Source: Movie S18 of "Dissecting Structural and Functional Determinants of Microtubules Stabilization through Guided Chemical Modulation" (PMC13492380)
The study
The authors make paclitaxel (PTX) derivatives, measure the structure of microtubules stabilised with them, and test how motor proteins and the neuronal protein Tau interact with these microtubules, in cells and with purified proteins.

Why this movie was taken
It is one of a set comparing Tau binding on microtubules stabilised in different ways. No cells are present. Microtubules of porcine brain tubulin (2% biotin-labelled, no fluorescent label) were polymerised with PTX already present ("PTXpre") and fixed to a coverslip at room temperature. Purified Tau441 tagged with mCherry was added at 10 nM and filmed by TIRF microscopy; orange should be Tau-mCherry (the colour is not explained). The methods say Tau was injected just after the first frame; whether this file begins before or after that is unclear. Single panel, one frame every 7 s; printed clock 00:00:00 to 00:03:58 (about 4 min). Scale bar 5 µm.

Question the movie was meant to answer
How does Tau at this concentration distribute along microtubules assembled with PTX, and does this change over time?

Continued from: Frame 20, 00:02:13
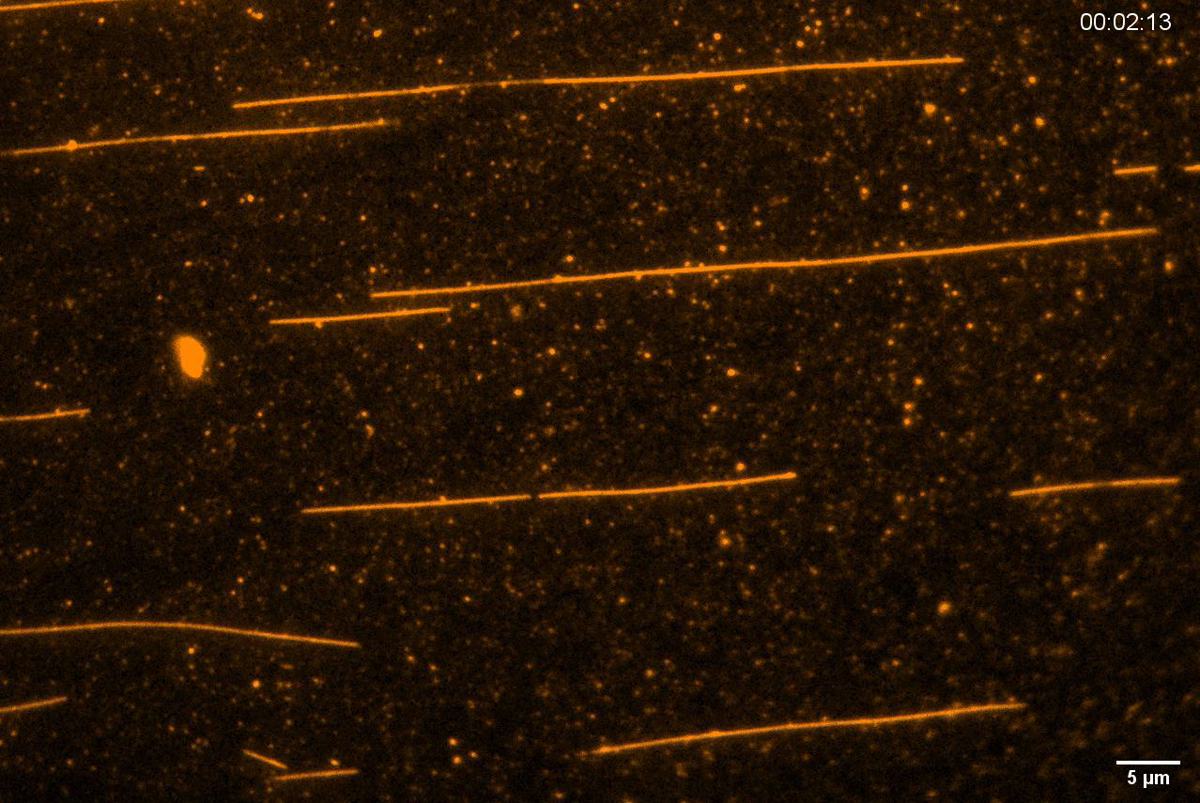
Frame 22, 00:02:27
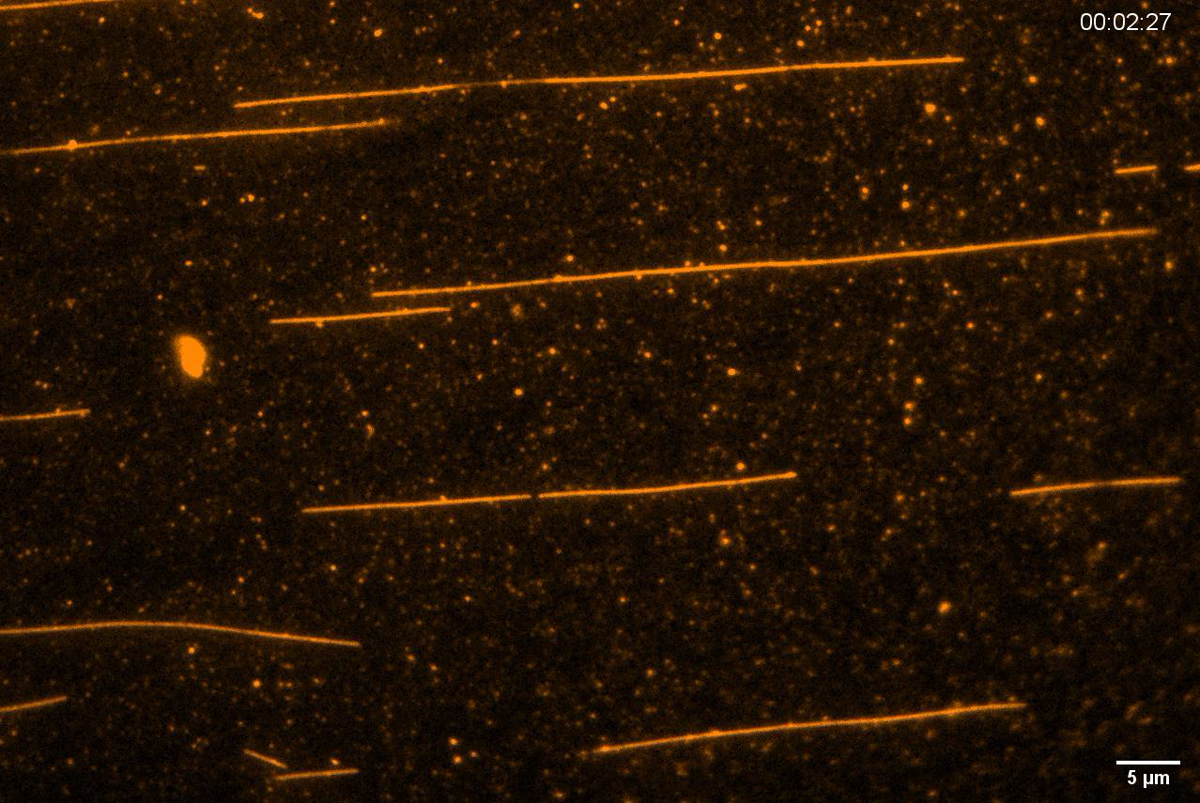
Tau's coat on the paclitaxel-built microtubules stays at its plateau for another 14 s: every filament keeps its length and dense line of Tau-mCherry, and no new patch or moving boundary appears. Microtubule ends also hold their positions, so the lattice shows no sign of losing subunits. The far end of the long central microtubule moves by only about 0.1 µm this time, and its slightly softer tip still fits a segment held loosely above the glass.

The roughly 13 µm microtubule lying in line with the middle one has a dim stretch of about 1 µm near its centre, at a little over half the brightness of its flanks, which keeps its place throughout the interval. Like the dim stretch of the uppermost microtubule, it does not fill. Such fixed features are probably local differences in the lattice or its height above the glass, since the edge of a growing envelope would be expected to move. Some faint puncta on the glass come or go, but no more than flicker or a small focus change could explain.

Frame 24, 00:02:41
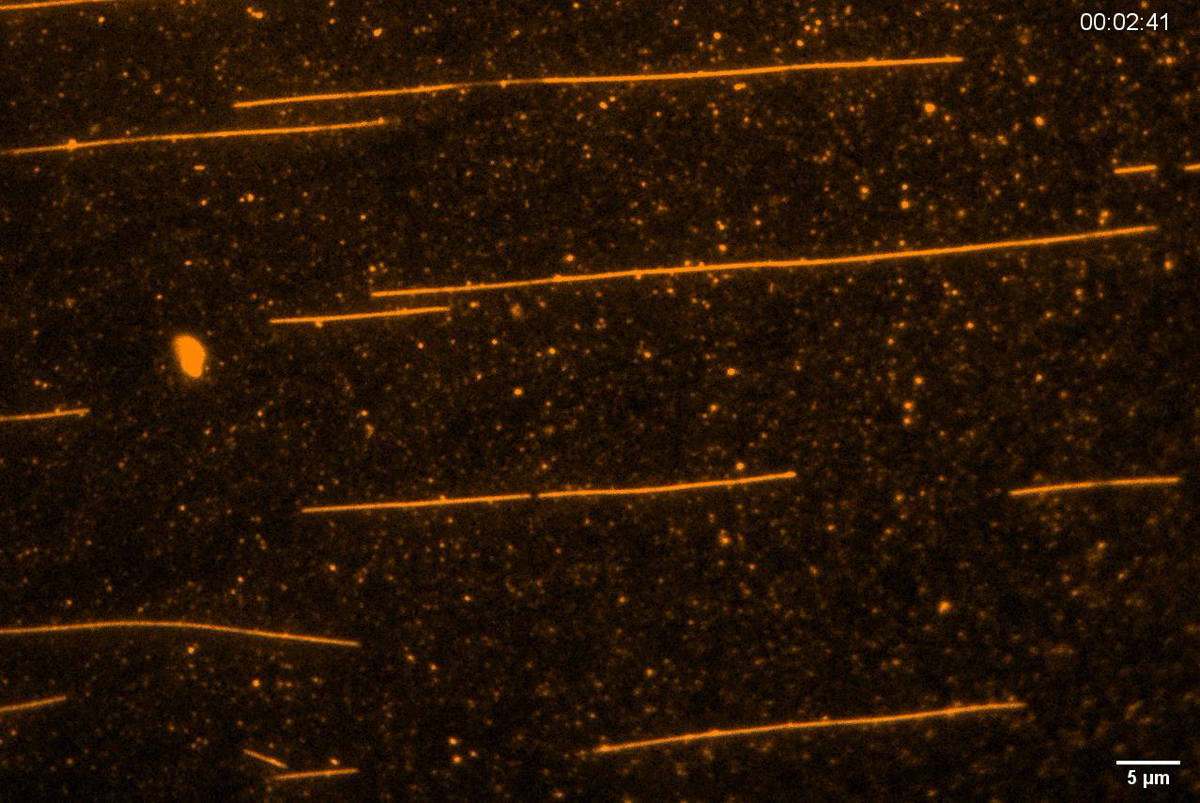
Tau's coat on the paclitaxel-built microtubules stays at its plateau for another 14 s. Each filament keeps its length and dense line of Tau-mCherry, with no new patch or moving boundary, and the fixed dim stretches, the break-like gap and most puncta stuck to the glass persist.

The free far segment of the long central microtubule bends again: its tip swings sideways by roughly 0.2–0.3 µm in the second half of the interval, while neighbouring filaments and nearby puncta barely move. It returns to almost the same place it occupied around 00:01:24–00:01:38, so the repeated swings look less like free wandering than like a tip that sometimes touches one contact on the glass, with thermal fluctuation or residual flow moving it between. Tau stays continuous along the bending segment, with no visible gain or loss, so bending this slight does not detectably redistribute it, although a nearly saturated display would hide small differences.

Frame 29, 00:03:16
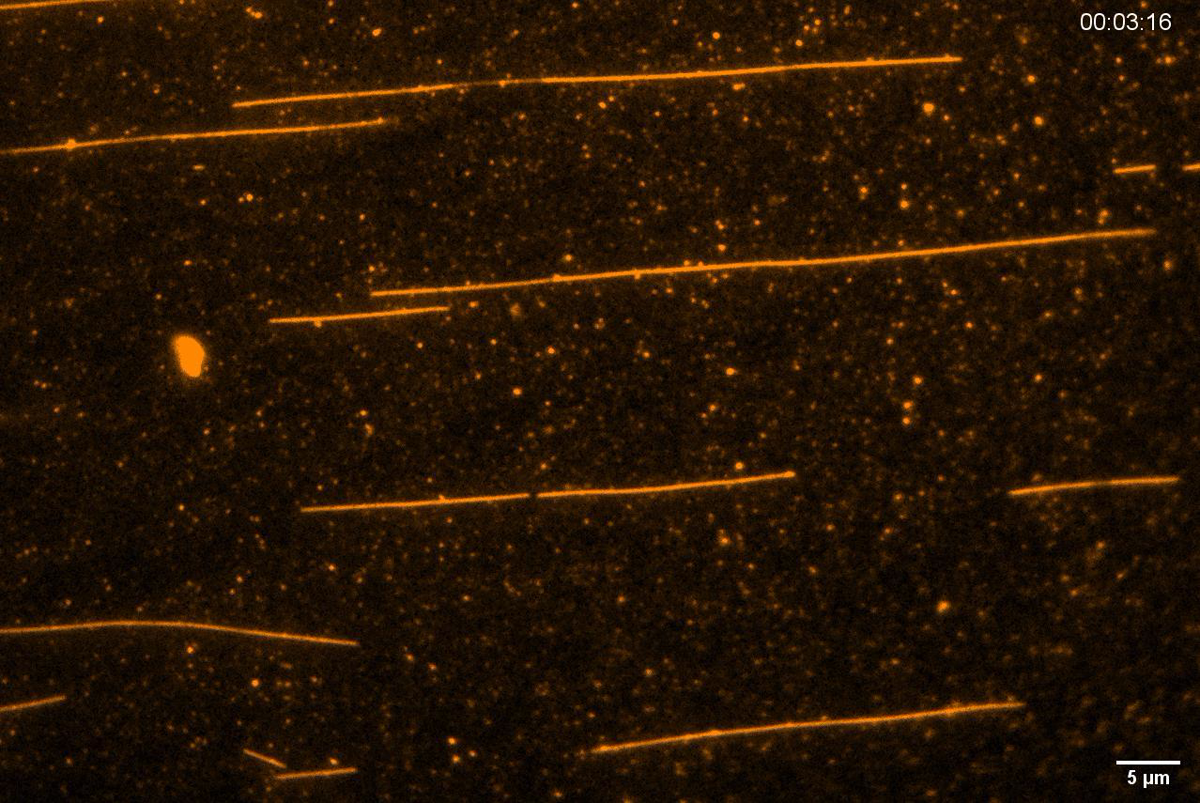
One microtubule has probably come off the glass: the segment beneath the large aggregate, with about 7 µm in view and the rest cut off by the field edge, is intact at 00:02:48, gone by 00:02:55 and does not return. Three small Tau specks stay exactly where they had sat along it, so that Tau was held by the glass, or by attachment points, rather than by the lattice. A soft haze also remains where the filament met the field edge. It stands clearly above background, so the microtubule has probably lifted out of the evanescent field while still tethered outside the view, rather than floating away whole. Failure of its biotin links is the likeliest cause. Shrinkage from the end would have to be unusually fast for a paclitaxel-bound lattice, and Tau release alone is unlikely, since neighbouring filaments keep their coats.

On these remaining filaments, Tau shows no new patches or moving boundaries. The loose end of the long central microtubule swings back by roughly 0.2–0.3 µm early in the interval and is then quiet, with Tau still continuous along it.

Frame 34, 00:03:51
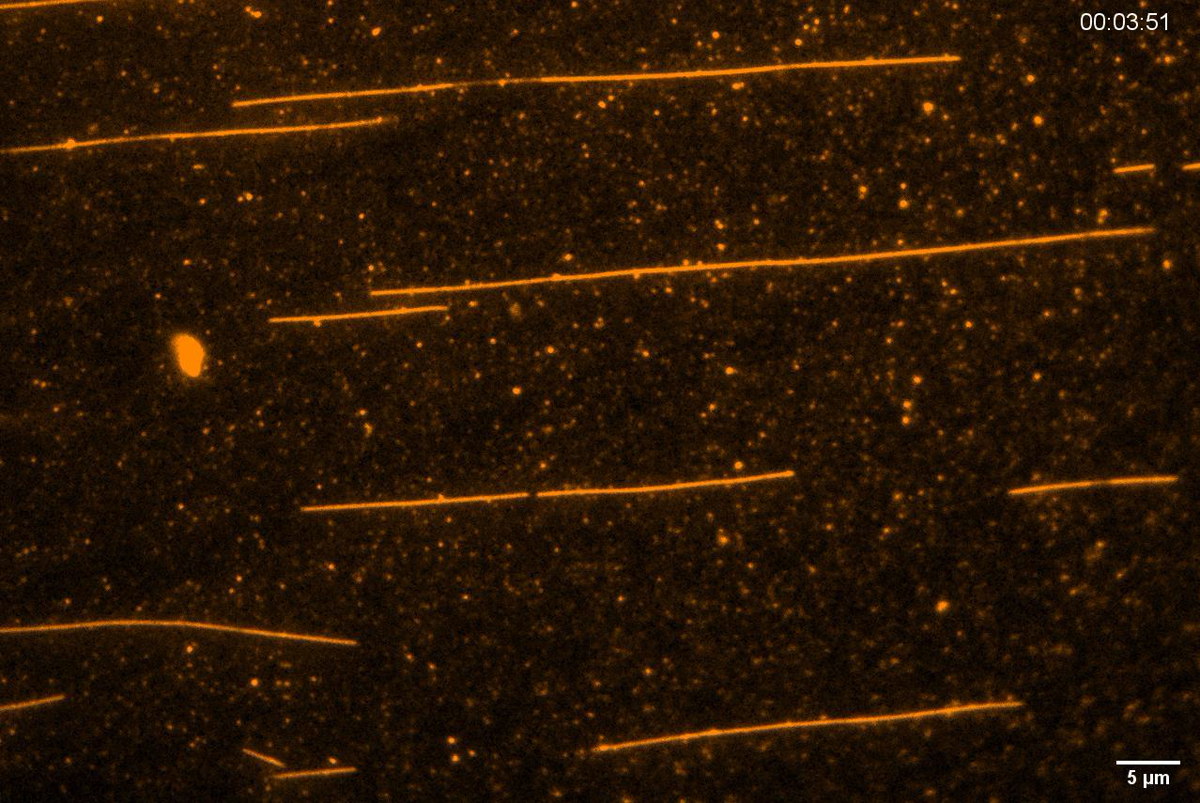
Tau's coat on the remaining paclitaxel-built microtubules stays at its plateau for another 35 s. Every filament keeps its dense line of Tau-mCherry, without new patches or moving boundaries, and the dim stretches and break-like gap persist. The loose end of the long central microtubule moves by only about 0.1 µm. The detached microtubule has not returned, and no other filament has come off, so that loss looks like a single local anchoring failure rather than general loosening.

Over nearly four minutes, then, Tau changes from almost complete to complete coverage within the first seconds and afterwards does not visibly redistribute. Because the same filaments, in the movie labelled S17, were coated by patches that nucleated, grew and merged, this plateau is best read as merged envelopes on lattice that began expanded by paclitaxel. In other work Tau can displace the drug and compact such a lattice (PMC13619133), but nothing here measures tubulin spacing or drug release, and exchange of Tau within the coat would look the same.

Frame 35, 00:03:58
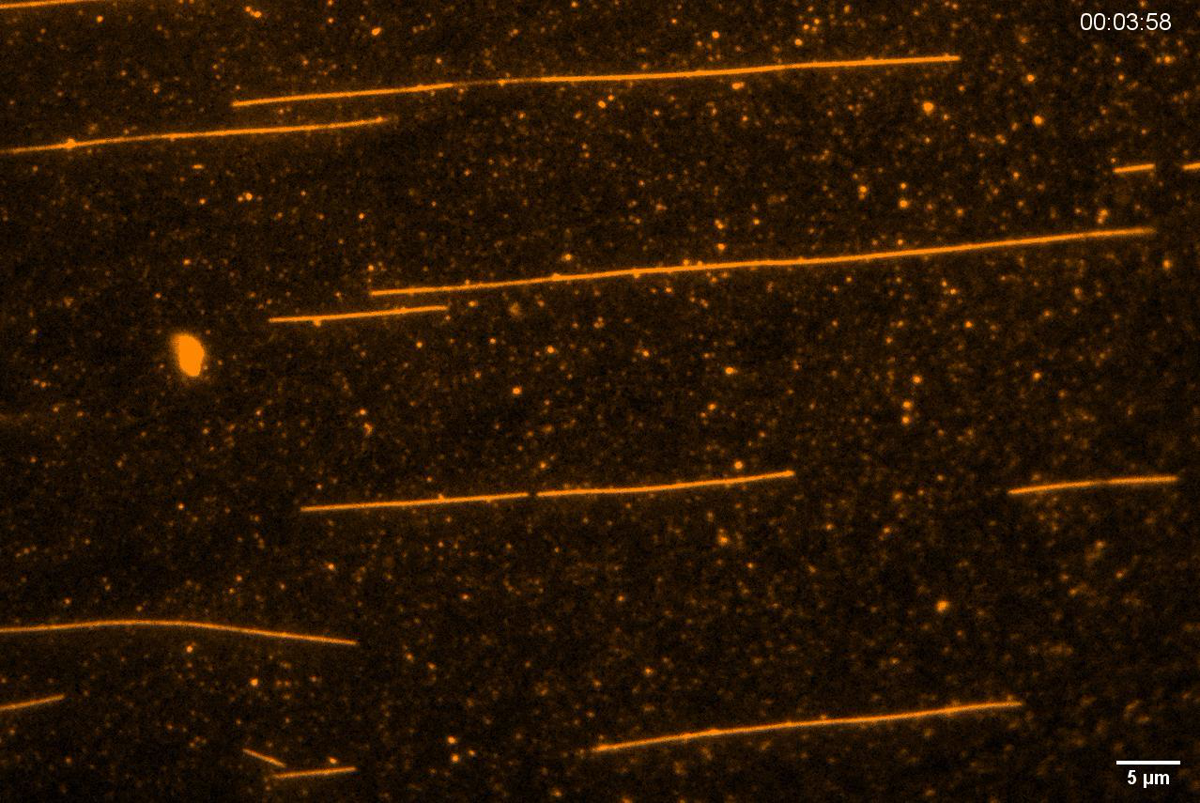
Tau's coat on the paclitaxel-built microtubules does not visibly change in this last 7 s. Each filament keeps its length and dense Tau-mCherry line, and the dim stretch of the uppermost one keeps its edges. The small Tau-positive specks beside the filaments neither slide nor spread, and most puncta stay put on the glass. Some faint ones brighten or fade, perhaps as Tau briefly lands and leaves, but no more than flicker could explain. The loose end of the long central microtubule shows at most a slight shift and softening at its tip.

The gap in the middle microtubule is as dark as the glass beside it and is now about 0.7 µm wide, compared with about 0.45 µm at clock zero. Both of its edges have drawn back slowly while Tau lay dense beside them, so it behaves like a break whose ends are separating or slowly losing tubulin, not like lattice waiting for Tau. Whether individual Tau molecules exchange within the coat remains unresolved.

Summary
Tau441-mCherry coats paclitaxel microtubules of unlabelled brain tubulin, which are seen only through Tau. At 00:00:00 Tau already covers most of the lattice, with short dark gaps in two filaments. The movie labelled S17 shows these same microtubules earlier, going from bare to patches that lengthen and merge, so this file begins with nearly complete Tau envelopes. By 00:00:07 puncta fill the solution and glass, probably as more Tau enters, and the short gaps in the long central and uppermost filaments close.

From about 00:00:21 to 00:03:58 the coat stays steady, with no new patch or moving boundary. A dim stretch of the uppermost filament never joins the dense coat, and the gap in the middle filament slowly widens from about 0.45 to 0.7 µm. The loose end of the central microtubule swings intermittently by 0.2–0.3 µm. Between 00:02:48 and 00:02:55 one microtubule lifts out of view, leaving specks and haze.

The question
The movie answers partly. Tau forms a dense, nearly continuous coat that does not visibly redistribute after about 14–21 s; compare 00:00:21, 00:01:45, 00:02:41 and 00:03:58. The main change is earlier, when the last short gaps close between 00:00:00 and 00:00:07.

That closing is probably the merging of envelopes whose growth the S17 file shows on the same filaments. The even line is therefore not evidence against envelopes on paclitaxel lattice. In other work Tau forms them there by displacing the drug and compacting the lattice, but not on GMPCPP (PMC13619133). S17 is labelled 40 nM on GMPCPP, so at least one label is wrong. As the second step on these filaments, this movie may show the higher Tau dose. Near-saturation, no tubulin signal and the 7 s interval leave density, spacing and exchange unresolved.

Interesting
1. The gap in the middle microtubule stays empty while others close, and it widens by about 0.3 µm. In S17 it first appears under a Tau coat, so it is probably a new break. Its widening is moderately certain, the cause a guess: light damage, slow loss of tubulin, or Tau compacting each piece and pulling the ends apart. Label-free interference imaging at different light doses, with and without Tau, would separate these.

2. The uppermost microtubule keeps a dim stretch of about 7 µm whose edges hold in both movies. The fixed edges are clear, the cause uncertain: lattice that resists the envelope state, damage, or greater height above the glass. Height-sensitive imaging, then electron microscopy of the same filament, could test this.

3. A Tau-coated microtubule leaves the glass within 7 s, while three Tau specks stay on its former line. Detachment is likely. Varying the biotin fraction, and tracking filaments without Tau, would show whether anchoring or Tau itself sets the loss rate.

